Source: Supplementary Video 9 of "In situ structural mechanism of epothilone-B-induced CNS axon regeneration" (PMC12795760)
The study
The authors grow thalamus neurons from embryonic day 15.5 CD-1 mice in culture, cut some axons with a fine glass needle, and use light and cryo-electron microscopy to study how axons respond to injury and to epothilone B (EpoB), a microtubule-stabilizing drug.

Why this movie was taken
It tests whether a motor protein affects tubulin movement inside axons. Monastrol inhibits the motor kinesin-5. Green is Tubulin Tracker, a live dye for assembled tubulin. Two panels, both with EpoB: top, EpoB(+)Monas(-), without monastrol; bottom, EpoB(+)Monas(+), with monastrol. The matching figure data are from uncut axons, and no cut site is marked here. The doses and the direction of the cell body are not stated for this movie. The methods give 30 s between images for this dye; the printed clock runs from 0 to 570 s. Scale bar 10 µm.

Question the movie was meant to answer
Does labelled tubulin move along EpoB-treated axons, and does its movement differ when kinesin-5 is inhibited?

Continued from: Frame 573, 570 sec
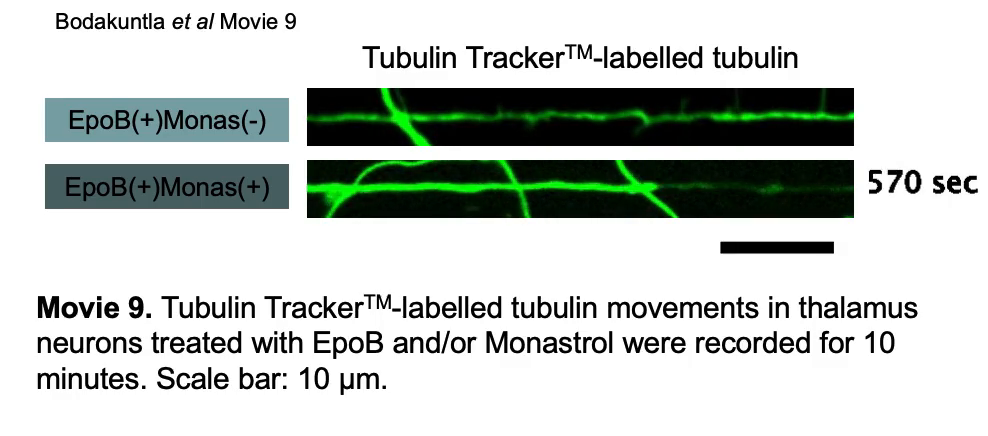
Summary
The axon's microtubule bundle is both scaffold and track, and motors and crosslinkers can slide or hold its polymers. EpoB stabilizes polymer, so compact label that shifts is more likely moved than disassembled and rebuilt. With monastrol, label left the heavily labelled axon at 30 s and had returned by 90 s. It bulged past the crossing neurite again at 150 s, and a packet stood 6 µm beyond it at 180 s and about 10 µm beyond at 240 s. The packet then shuttled near the older enrichment, fell back to about 4 µm by 360 s, nearly stalled between 450 and 540 s, and apparently rejoined the thick axon by 570 s. Steps averaged from near zero to 0.2 µm/s, with little net gain. The older enrichment kept its place. Without monastrol, assembled tubulin reshaped locally but showed no comparable travel. Opposing motors are a likely cause of the shuttling; elastic tension, a carried swelling or a neurite tip remain possible.

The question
The movie answers this partly. Labelled tubulin does move in the monastrol-treated, EpoB-exposed axon: the packet is absent from the weak strand at 90 and 120 s, about 10 µm past the crossing at 240 s, about 4 µm at 360 s, and back at the crossing by 570 s. If the drug was effective, kinesin-5 activity is therefore not required for this movement. In the axon without monastrol, the same times show rearrangement but no clear long-range movement. That contrast alone would suit kinesin-5 acting as a brake on microtubule movement, as reported in other neurons (PMC9587155). However, in the study's companion recording an uncut axon with EpoB alone carries compact packets that shuttle over several micrometres in steps up to about 0.1 µm/s. This axon without monastrol is therefore not a reliable guide to what EpoB axons do, and an effect of inhibition cannot be claimed. There is one axon per condition, labelling differs from the start, and dense label could hide sliding. The direction of the cell body is unknown, so inward and outward transport cannot be assigned to particular motors. No EpoB-free axon is shown here.

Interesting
1. The axon just before the crossing thins as a packet leaves (30 and 150-180 s) and fills when label returns (90 and 570 s), with roughly matching amounts at 30 and 570 s. Yet it also refills slowly from about 330 to 480 s while the packet is still out. The packet is probably polymer that parks beside the crossing and leaves, with the bundle replenished separately; the tip of a second neurite following the strand is an alternative. I am confident of the timing, not the cause. Photoconverting tubulin while imaging a membrane marker would separate these. Another movie of the study shows KIF5 (kinesin-1) at some tubulin puncta, so acute inhibition of kinesin-1 and of dynein would be the next test.

2. The older enrichment stays put while the packet approaches and leaves (240-360 s). It may be a crosslinked bundle or a branch or adhesion site that impedes transport. Its stability is fairly clear, its role a guess. Photobleaching it, then cryo-electron tomography of the same site, could test this.

3. Without monastrol, the axon is patchier by 570 s, and its side processes, already faintly visible at 0 s, hold more label; the base of one fills between 360 and 390 s. These could be microtubules entering filopodia or branches, buckled polymer or early beading from stress or light exposure. I am fairly sure of the change. Actin and membrane markers, lower light doses and EpoB-free controls would help.

